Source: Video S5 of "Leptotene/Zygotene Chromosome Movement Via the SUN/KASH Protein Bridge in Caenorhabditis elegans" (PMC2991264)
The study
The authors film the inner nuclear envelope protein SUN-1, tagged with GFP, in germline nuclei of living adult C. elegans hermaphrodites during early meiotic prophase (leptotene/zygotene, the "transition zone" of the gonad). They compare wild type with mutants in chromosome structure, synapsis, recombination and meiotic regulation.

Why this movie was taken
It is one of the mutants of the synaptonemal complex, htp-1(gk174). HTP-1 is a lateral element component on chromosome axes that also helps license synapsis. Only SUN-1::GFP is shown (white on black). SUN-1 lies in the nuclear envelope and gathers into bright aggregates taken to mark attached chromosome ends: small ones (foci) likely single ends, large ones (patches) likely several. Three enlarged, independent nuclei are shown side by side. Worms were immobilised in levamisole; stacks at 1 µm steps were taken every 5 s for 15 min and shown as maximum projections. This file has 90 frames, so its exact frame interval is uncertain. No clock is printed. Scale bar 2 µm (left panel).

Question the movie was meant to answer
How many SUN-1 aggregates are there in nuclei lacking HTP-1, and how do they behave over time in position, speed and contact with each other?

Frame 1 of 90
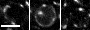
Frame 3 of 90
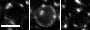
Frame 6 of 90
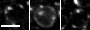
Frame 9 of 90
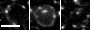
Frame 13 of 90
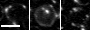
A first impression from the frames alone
Motion looks like long holds broken by single large jumps, so HTP-1 loss may change how often ends move rather than how fast. Several aggregates stay put for many frames and then jump about 0.45-0.6 µm, mostly within one frame interval. The typical step of the brightest aggregates is about 0.07 µm (earlier measurement). The largest jumps exceed the mean step measured in the paper's wild-type movie (about 0.24 µm per frame). The low average could therefore come from fewer or shorter runs at normal top speed. Ends held by chromosome drag or premature synapsis and then suddenly released would give this pattern. This separates a motor defect from a restraint defect, which a mean speed cannot do.

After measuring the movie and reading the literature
Chromosome ends mostly still, hops few and small
In three filmed worm nuclei lacking HTP-1, chromosome-end spots mostly stay put and sometimes hop by 0.3 to 0.45 micrometres, but moves above 0.4 micrometres were no more common than tracking error, so there is no good evidence that the ends keep normal top speed and merely move less often.

SUN-1 aggregates mark chromosome ends pulled along the nuclear envelope by dynein (established). The first reader saw htp-1 ends hold still and then jump 0.45-0.6 µm, and proposed that HTP-1 loss changes how often ends move rather than how fast.

What cannot be tested comes first. Synapsis is unlabelled, the frame interval is uncertain and there is one htp-1 movie of three nuclei, so the cause of a hop is out of reach. One measurement favours the first reader: with the loosest linking, the htp-1 share of wild type's large steps levels at about 0.09 above 0.4 µm.

The holds are real. The median htp-1 step, 0.056 µm, equals that of motor-uncoupled SUN-1(G311V) and is a third of wild type. Jumps are few: 18 of 805 steps exceed 0.3 µm and 5 exceed 0.45; 13 of 751 and 1 of 751 survive an identity filter. At least four large links were swaps. All three named events are visible, but one is a fusion, one a displaced focus that stays displaced, and one falls in the last frame. The excess over G311V has an interval including zero, and the tracker both missed a third of synthetic jumps and made false steps up to 0.38 µm.

The interpretation is not supported. With tighter linking the share falls with step size, and once G311V error is subtracted it is at or below zero above 0.4 µm in 3 of 3 nuclei at every gate. Shrunken wild type fits better than a wild-type and immobile mixture in 97-98% of bootstraps. It is not an exact shrunken copy: 1.7% of steps exceed 0.3 µm where 0.03% are predicted. Clustered holds occur in 4 of 4 comparison movies, so they are not an htp-1 trait.

Restraint, as opposed to a dead motor, is consistent with htp-1;syp-1(RNAi), whose steps match wild type in the one movie opened. That is the source paper's own conclusion: it plots htp-1 speeds, says long tails are lost, and titles Figure 5 with precocious synapsis as the cause (wild type). Intact ZIM-3 overlap argues that attachment is present. Its own wording is that synapsis 'likely' inhibits mobility. Oscillation on the spot with rare 0.5 µm tracks is already described for worm chromosome ends, and pauses with fast runs for yeast.

Left over: dwell and run statistics from fast 3D tracks. Low interest.

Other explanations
(1) Normal top speed, fewer or shorter runs (first reader). FOR: 2 to 3 visible hops, mild hold clustering, excess over a shrunken copy, raw plateau at the 10-px gate. AGAINST: error-subtracted ratio at or below zero above 0.4 µm in 3 of 3 nuclei; mixture fits worse in 97-98% of bootstraps; holds cluster in 4 of 4 other movies. 12%.
(2) Jump tail entirely tracking error, flicker or z projection. FOR: interval against G311V includes zero; false steps up to 0.38 µm in synthetic static spots; at least 4 identity swaps. AGAINST: right 85-86 is visible by eye and persists 5 frames. 15%.
(3) Stage or nuclear drift. AGAINST: median panel shift 0.02 µm; between-panel correlations 0.11-0.42 show a small shared component that is far below the jumps. 3%.
(4) Unequal frame interval across movies. All have 90 frames; not excluded, and it would change the wild-type comparison in size and possibly in shape.

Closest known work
Nearest opened: PMC2991264 (the source; opened): same strain and movie set, full speed distribution, lost long tails, and syp-1(RNAi) evidence for restraint. Left as new: only dwell and run statistics, which these three nuclei cannot settle.
PMC6823321 (opened, passages): review; C. elegans ends oscillate on the spot with rare fast tracks averaging 0.5 µm, citing Wynne 2012; same motion type, not htp-1.
PMC3255982 (Wynne 2012): not available, known only through that review.
PMC8656277 (opened, passages): yeast telomeres with pauses, rare fast runs and slower indirect motion at 0.5 s; other organism.
PMC3649994 (opened, passages): spd-3 lowers >160 nm/s movers from 10% to 0.82%, G311V 0.29%; same measure, motor-side defect.
PMC3591285 (opened, passages): no htp-1 speed passage found.

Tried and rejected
Drift; duplicated frames and saturation; link gates 5, 6, 8, 10 px and thresholds 4, 5, 6; identity filter, which removes some real jumps; two-parameter scaled fit against one-parameter mixture, an unequal contest, replaced by equal one-parameter fits with track bootstrap; synthetic jumps. My first version relied on the filtered ratio alone (0.01 above 0.4 µm) and said undercounting could not explain the missing tail; both are narrowed here because the unfiltered ratio depends on the gate.

